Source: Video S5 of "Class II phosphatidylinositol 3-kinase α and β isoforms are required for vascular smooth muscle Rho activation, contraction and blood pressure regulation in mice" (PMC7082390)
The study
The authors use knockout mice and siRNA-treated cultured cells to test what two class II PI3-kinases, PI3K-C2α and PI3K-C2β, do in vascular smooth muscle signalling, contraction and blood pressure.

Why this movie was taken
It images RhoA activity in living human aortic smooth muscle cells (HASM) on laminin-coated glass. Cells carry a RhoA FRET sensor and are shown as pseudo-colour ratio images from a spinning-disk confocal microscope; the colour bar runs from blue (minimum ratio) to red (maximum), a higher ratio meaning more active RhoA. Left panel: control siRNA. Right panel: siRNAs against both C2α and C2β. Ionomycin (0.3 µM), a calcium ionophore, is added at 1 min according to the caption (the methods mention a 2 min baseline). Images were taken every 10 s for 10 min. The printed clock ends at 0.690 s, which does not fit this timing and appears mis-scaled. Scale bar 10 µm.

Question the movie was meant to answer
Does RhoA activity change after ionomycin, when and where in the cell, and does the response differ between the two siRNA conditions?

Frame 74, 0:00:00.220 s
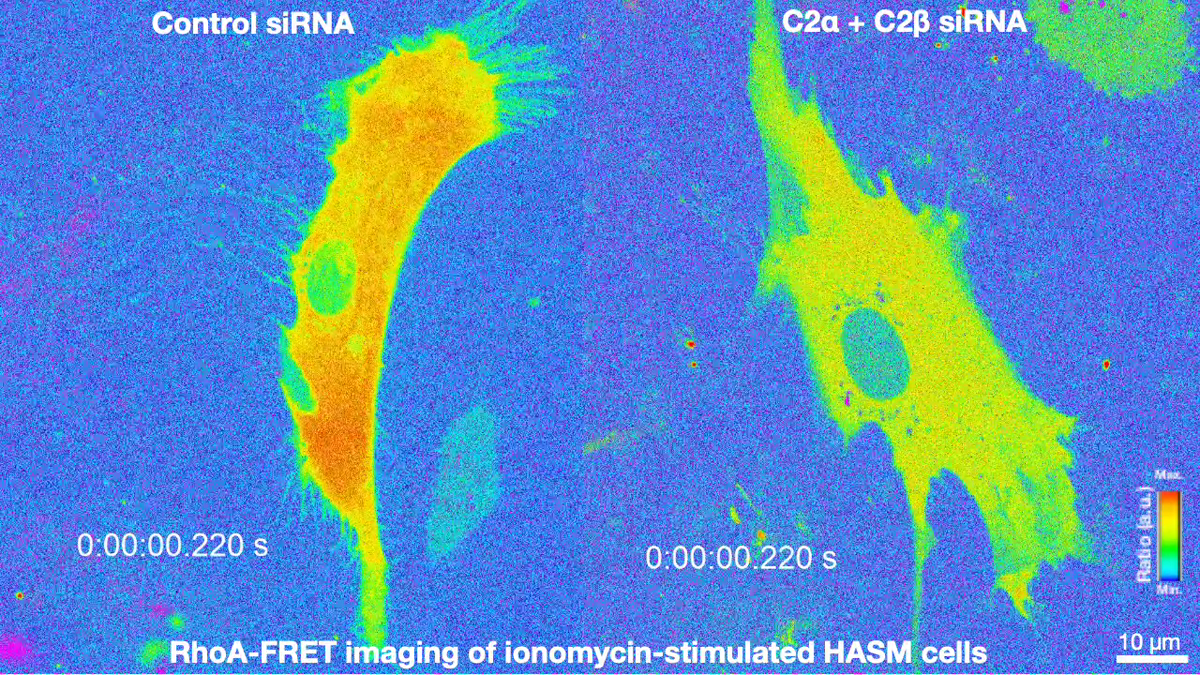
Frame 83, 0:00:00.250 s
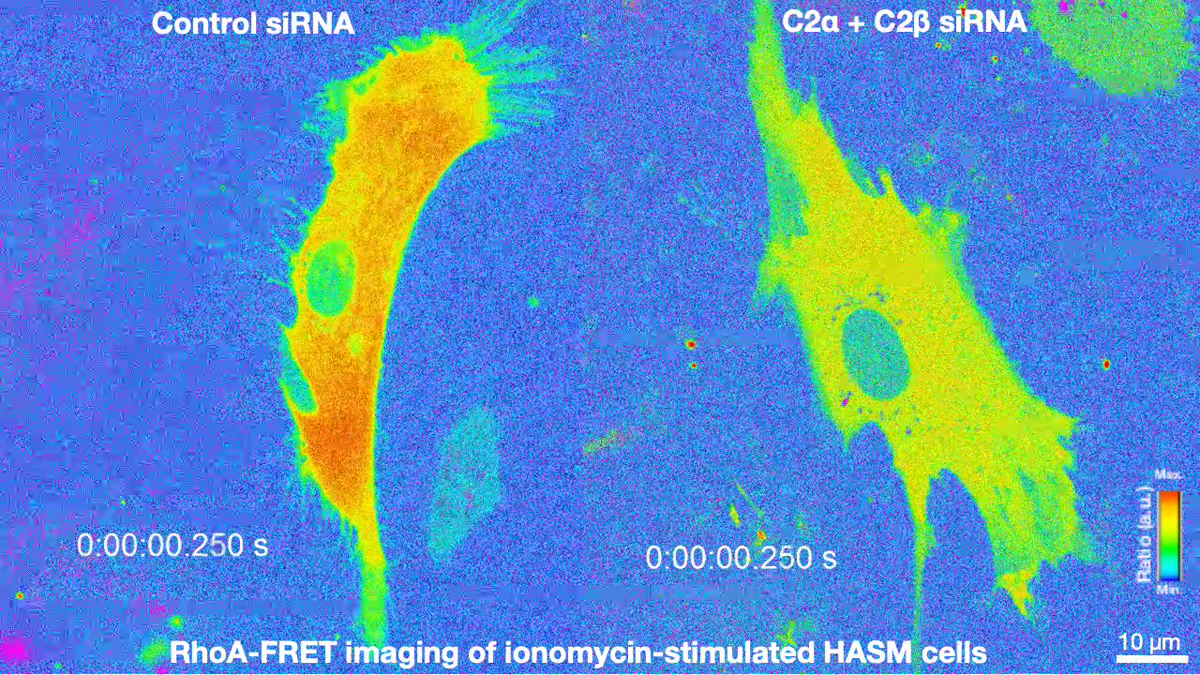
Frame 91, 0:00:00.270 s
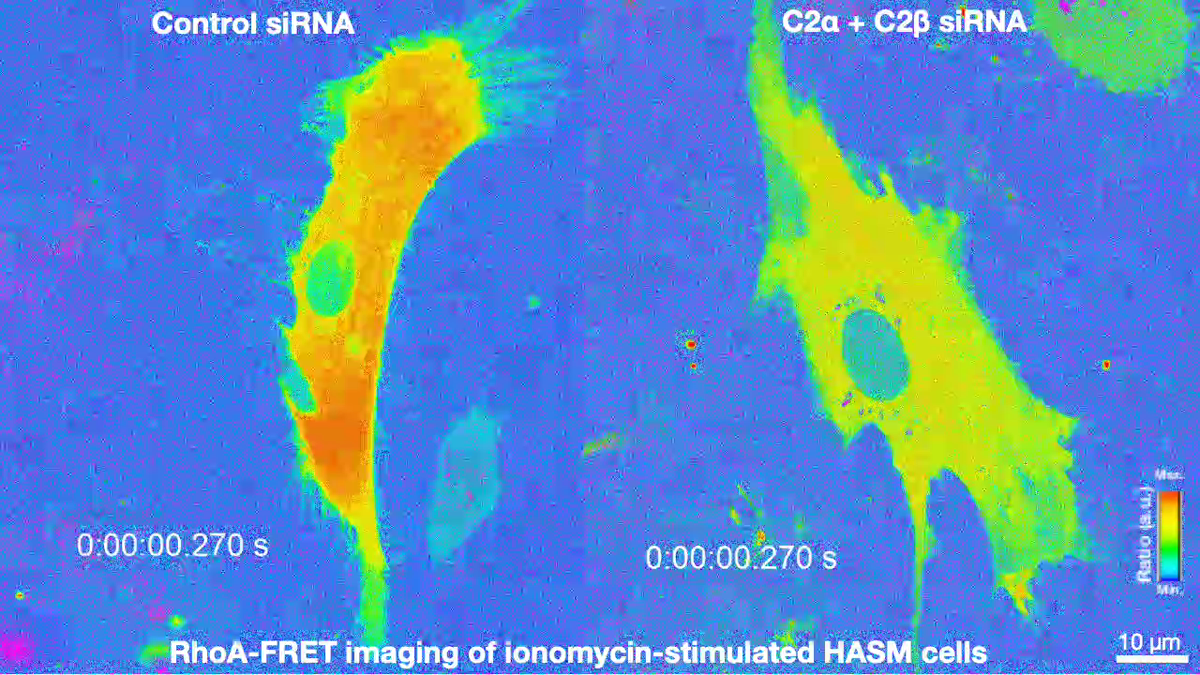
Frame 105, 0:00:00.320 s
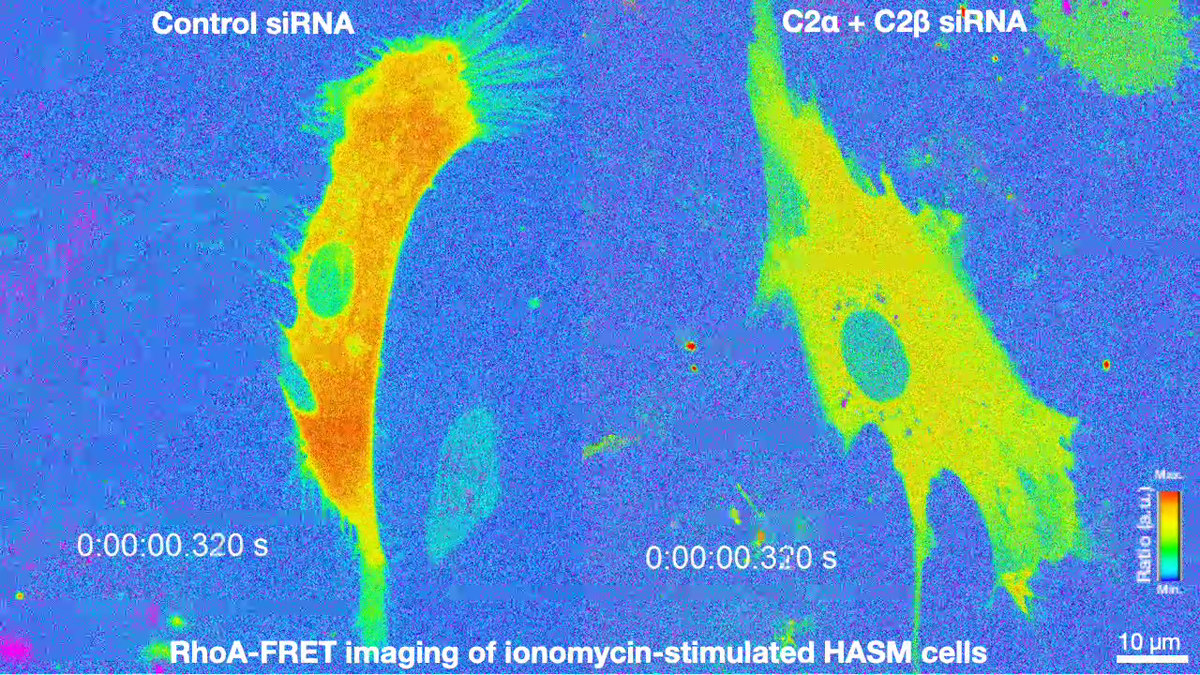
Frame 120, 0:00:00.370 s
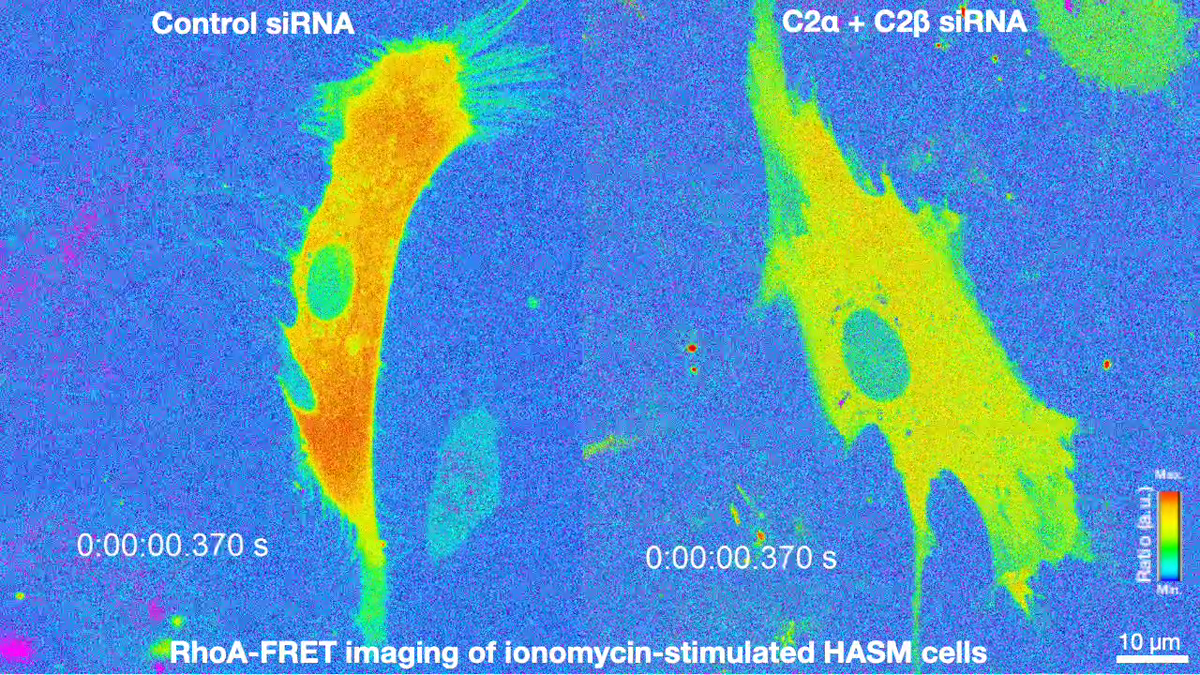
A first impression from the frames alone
The burst of retraction comes late and coincides with the end of the RhoA rise. Frames: the margin already creeps inward before ionomycin. According to the notes it then speeds up three- to fourfold around 0.25-0.29 s, roughly two minutes after the mark on the 10 s scaling, as RhoA approaches its maximum. It slows again while RhoA is still on its plateau. Established knowledge: calcium can activate light-chain kinase directly. Inference: the delay suggests that a threshold of RhoA activity or sudden adhesion failure sets the burst, and that the speed follows the change in RhoA more than its level.

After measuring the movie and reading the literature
One cell's fastest shrinkage lags its RhoA rise
In the one control cell filmed, the edge pulls in fastest about two minutes after a calcium ionophore is added, as its RhoA signal stops rising; the cause of this delay was not tested.

First, what is missing. The claim about cause needs calcium, RhoA and edge position in the same cells, several cells, and a Rho kinase inhibitor with time-resolved edges. None can be done here. The RhoA-burst coincidence rests on one control cell, and the only comparable movie, S6, does not give a clean repeat.

What is seen is real. In that cell the broad edge creeps at about 0.36 µm/min after the ionomycin label, begins to accelerate about 80 s later and reaches about 1.9 µm/min at 120-160 s. All six rows measured on the concave side share the burst, and the neighbouring knockdown cell shows no matching area loss. The edge moves inward while the ratio rises, opposite to what a colour threshold would fake. Displayed RhoA reaches its plateau at clock 26-27, as the edge moves fastest. The contrast is smaller by area: the cell was already shrinking before the drug, and the burst is only 2.6 times that rate. Compression blur and an unsteady baseline make RhoA onset uncertain, and the paper's averaged RhoA rises slowly to about 360 s.

Does speed follow the change in RhoA? Not at the same time: in three of six edge measures the correlation is weak, in three it is zero or negative. Allowing a delay of about a minute changes this. The delayed rate then beats the level in two measures, ties in one and loses in three. Slowing while RhoA stays flat favours rate; later speed-ups without a RhoA rise go against it, but the clearest of these appears strongly in only two of six rows and the edge softens then. So rate and level cannot be separated here. The long fibres stay anchored through the burst, which argues against their failure, but adhesions beneath the margin are unseen.

The simplest account is ordinary delayed contraction. In control calcium imaging, signal peaks about 30 s after its jump and 8 of 34 tiles peak in movement at 110-310 s; yet three of these eight are at half speed by 50-60 s. Such movement appears in two of four calcium movies. It is absent with both kinases depleted, but also with C2α alone, so that absence is weak evidence. The paper shows Rho kinase inhibition blocks contraction.

The paper shows this cell narrowing and plots RhoA, without a lag in the parts examined. High RhoA before retraction is already published. What remains is one more instance, in one smooth muscle cell.

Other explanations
1. Speed follows the rate of RhoA change. Same-time version (about 3%): correlation with the derivative is 0.14 to 0.37 in 3 of 6 edge measures and -0.23 to -0.02 in the other 3. Delayed version (about 12%): with the derivative taken 5-8 steps earlier, correlation is 0.27 to 0.85; it beats the correlation with level (0.61-0.72) in 2 of 6 measures (y~170: 0.85 v 0.61; flank: 0.80 v 0.72), ties in 1 (0.66 v 0.67) and loses in 3. Slowing at a flat RhoA level also favours it; later accelerations without a RhoA rise go against it. All series are smoothed and autocorrelated, with no significance test.
2. Adhesion failure (about 10%). For: a tail tip leaves its anchor in one S1 cell. Against: the long fibres stay anchored through the burst and 6 of 6 rows speed up together. Adhesions under the margin are not imaged: untested.
3. RhoA threshold (about 10%): not separable from a lag with one cell and one dose.
4. Calcium acting directly through light-chain kinase alone (about 5%): calcium peaks early and the Rho kinase inhibitor blocks contraction, but early movement in 3 of 8 S1 tiles is compatible with a direct part.
5. Display artefact: very low for the burst; moderate for the claim that the RhoA rise ends exactly then, since the paper's average curve rises slowly to about 360 s and the colour display may compress the upper range.

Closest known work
Nearest, opened in passages: PMC8942371, high RhoA-GTP precedes retractions, from 4244 retractions in 23 fibrosarcoma cells (spontaneous, local). Left as new here: only a whole-cell, ionomycin-stimulated instance in one smooth muscle cell.
PMC7082390 (source; text passages, Figs 6 and 9 opened): same cell and RhoA rise; no lag seen.
PMC10297213 (passages): edge velocity follows the GTPase activation rate, for Rac1/Cdc42 and protrusion; the first reader's idea in another GTPase and direction.
PMC11548655 (passages): ionomycin activates RhoA and Rho kinase in fibroblasts, first RhoA peak at 4 min.
PMC7710677 (passages): time lags between Rho and myosin pulses measured in U2OS cells.
PMC6125323 (passages): histamine/thrombin, calcium and RhoA activation at 3-5 min in endothelium.
PMC4766498: seen only as a search abstract.

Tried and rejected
Per-frame RhoA onset: rejected, because compression blur shifts the displayed hue. S6 fixed-threshold area as a repeat: rejected, because the ratio falls at the same end. First optical-flow pass: contaminated by brightness jumps and failed frames, especially S4. Checks (no output) and 36 (numerical error): discarded for a check. A check finds movers that are visible in S1, but its tiles are coarse, neighbouring tiles may share a cell, its window ends about 37 steps after the jump (4 of 14 C2β peaks lie at that limit), and its zero in C2α shows that a zero is weak evidence. Not run: a rate-versus-level comparison restricted to sharp frames with a significance test, for lack of remaining calls. My own earlier statement that speed correlates better with RhoA level than with its delayed rate held in only 3 of 6 measures and is withdrawn.

